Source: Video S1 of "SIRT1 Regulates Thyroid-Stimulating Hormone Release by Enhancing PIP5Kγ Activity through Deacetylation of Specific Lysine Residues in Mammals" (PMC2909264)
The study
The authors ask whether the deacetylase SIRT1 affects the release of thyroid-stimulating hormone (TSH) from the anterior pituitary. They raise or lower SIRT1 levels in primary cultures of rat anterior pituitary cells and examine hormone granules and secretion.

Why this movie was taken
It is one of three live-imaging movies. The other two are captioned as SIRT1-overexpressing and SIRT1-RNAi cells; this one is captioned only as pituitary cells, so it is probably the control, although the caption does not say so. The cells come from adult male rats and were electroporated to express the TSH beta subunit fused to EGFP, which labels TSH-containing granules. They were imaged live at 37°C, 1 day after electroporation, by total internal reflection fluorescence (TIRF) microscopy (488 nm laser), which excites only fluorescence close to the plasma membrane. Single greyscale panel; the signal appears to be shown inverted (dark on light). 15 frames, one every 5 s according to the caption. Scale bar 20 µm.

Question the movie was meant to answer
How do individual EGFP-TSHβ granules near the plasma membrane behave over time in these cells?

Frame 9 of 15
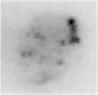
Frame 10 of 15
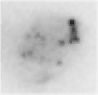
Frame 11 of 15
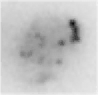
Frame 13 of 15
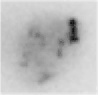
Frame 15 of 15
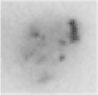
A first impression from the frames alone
Two distant clusters leave their sites in the same 5 s step, apparently in opposite directions, and signal then returns toward both sites. Frames show: between frames 12 and 13 the pair nearly disappears while a spot nearer the far end strengthens, and the marginal spot is replaced by a streak lying inward, toward the neighbouring patch. By frames 14-15 weak signal is back at the pair's site, and the streak has become a spot edging back outward. The large store and the neighbouring patch stay in place, so stage drift or a whole-cell shift cannot explain it. The store and haze brighten in the same step. Inference: after about 55 s of near-immobility, a cell-wide trigger such as a spontaneous calcium transient, a cortical contraction or a short burst of motor activity may have loosened several clusters together while others stayed anchored. Coincidence, or a tilt of the cell base in the evanescent field, remains possible. The notes describe each loss but not their synchrony or joint reversal.

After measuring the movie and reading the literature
One granule spot jumps as other spots fade
In one of 14 five-second steps, in one pituitary cell, one hormone-granule spot moved sideways while a pair of spots across the cell and two smaller spots faded; the change is real, but it was seen once and nothing shows whether a common trigger, a shift of focus or cell base, or chance linked them.

The tests that the trigger idea needs (calcium, a membrane marker, fast imaging, repeat control cells) cannot be run on this movie. What can be counted is one event in 14 steps of one cell, with 0 of 2 other movies showing the like, though those cells are poor for the test.

The change is real. From frame 12 to 13 the interior correlation drops to 0.46, against 0.79-0.90 in the 11 earlier steps. A granule spot near the margin, steady for 55 s, jumps 8.6 px toward its neighbouring patch and then comes part-way back, without reaching its old place. In the same step a pair of spots across the cell loses over half its contrast. The large store does not move, so drift is excluded.

Whether the pair left is unclear. Its shape is best matched in place in frame 13 (0.74), but there is a second match 10 px below (0.63), and the right spot alone fits better below (0.81) than in place (0.52). By frame 14 the pair is back with no match below. Weak signal was already at the lower site in earlier frames, and the authors circled a vanishing granule near there at 15 s, by my reading. Either one spot made a brief trip, or the pair dimmed while a dim site brightened.

Is the timing shared? Evidence is mixed. Six of ten fixed sites change by over 40% in this step (p = 0.022), but a seven-region version gives p = 0.63-0.87, and blocks give 0.018-0.078. Pair and marginal contrast also rose and fell together before the event (r = 0.91, but 0.44 and 0.64 by peak height). A shared focus or base-height change could do that, yet blur alone would dim the patch too and cannot move a spot. A one- or two-frame skip is possible; a long gap does not fit.

The paper counts granules vanishing within 5 s and shows only 0-25 s. Granules that start to run, or leave and return without fusing, are established in insulin and chromaffin cells. What remains as new is only the coincidence. I favour an ordinary run with ordinary fading (45%), then a shared optical or height change (35%); an active cell-wide trigger is about 8%. One caution follows by inference: in this cell a spot lost from its site in 5 s can reappear nearby or return, so some counted losses need not be release.

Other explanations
(A) Shared focus or base-height change plus one real jump, about 35%. FOR: pair-marginal coupling before the event; mean coupling among compact spots is weakly positive (0.19, 0.26 haze-normalised); 5 of 6 changing sites dim while haze brightens; fine sharpness falls late. AGAINST: blurring frame 12 enough to match the pair's loss halves the patch (34.2 to 18.5), but the real patch stays near 30 and store edge sharpness is unchanged; upper-left brightens (12.3 to 23.5); blur cannot move a spot 8.6 px. Local tilt is not tested: no membrane channel.
(B) One or two skipped frames, or uneven timing, about 10%. FOR: background jumps; all three last steps change more than usual. AGAINST: a long gap does not fit, since bottom patch (0.93) and upper-left (0.76) look like a lag of 1-3 frames.
(C) Cell-wide calcium, cortical or motor trigger, about 8%. FOR: several sites change in one step (p = 0.022). AGAINST: n = 1; no calcium or membrane signal; store, patch and bottom patch keep their places; region test negative.
(D) A different granule arriving as the marginal one is lost, about 2%: 5 s sampling cannot exclude it, and fitted amplitude rises from 38 to 64.
(E) Drift or whole-cell shift, under 1%: excluded by registration.

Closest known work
Nearest: PMC9478610 (passages opened), a review of insulin granules in TIRF. Same: granules arrive and depart without exocytosis, small axial moves change brightness strongly, calcium influx raises turnover, and 6-8 frames per second suffice for tracking (this movie has 0.2). Differs: insulin cells; no joint change of distant clusters in the passages read.
PMC4195697 (passages opened): INS-1 granules are stationary, diffusive-like or directed, and one can switch mode. Same as the marginal spot's run; no synchrony analysis seen.
PMC3906151 (passages opened): chromaffin granules caged, free or directed, with switches on stimulation; confocal.
PMC4361759 (passages opened): T-cell microvilli vary in TIRF brightness by height with little lateral motion; other cell, membrane structures.
PMC6125338 (passages opened): myosin-II alters vesicle mobility in fibroblasts.
Left as new: only the coincidence in one step of one TSH cell. Eight searches showed no TSH-granule TIRF study and no synchronous cluster displacement; this is weak evidence of absence.

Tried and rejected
Drift: rejected. Uniform blur alone: rejected. Long gap: unlikely; a short skip stays open. Seesaw between old and new sites before the event: not supported (step r -0.21 to -0.55, p 0.08-0.55). My own earlier claim that the pair has no downward match in frame 13 was wrong: printing all shifts shows a second peak at +10 px, so 'in-place dimming' is now only a possibility. My earlier claim that other compact spots stay was also too strong: centre, mid and upper-left change too. First block test on Video S2 gave undefined values from clipping and was rerun. Positive control: the block test finds the visible marginal jump (z = -7.2). Not possible here: calcium, membrane height, fast tracking, fixed-cell tilt control, repeat control cells.

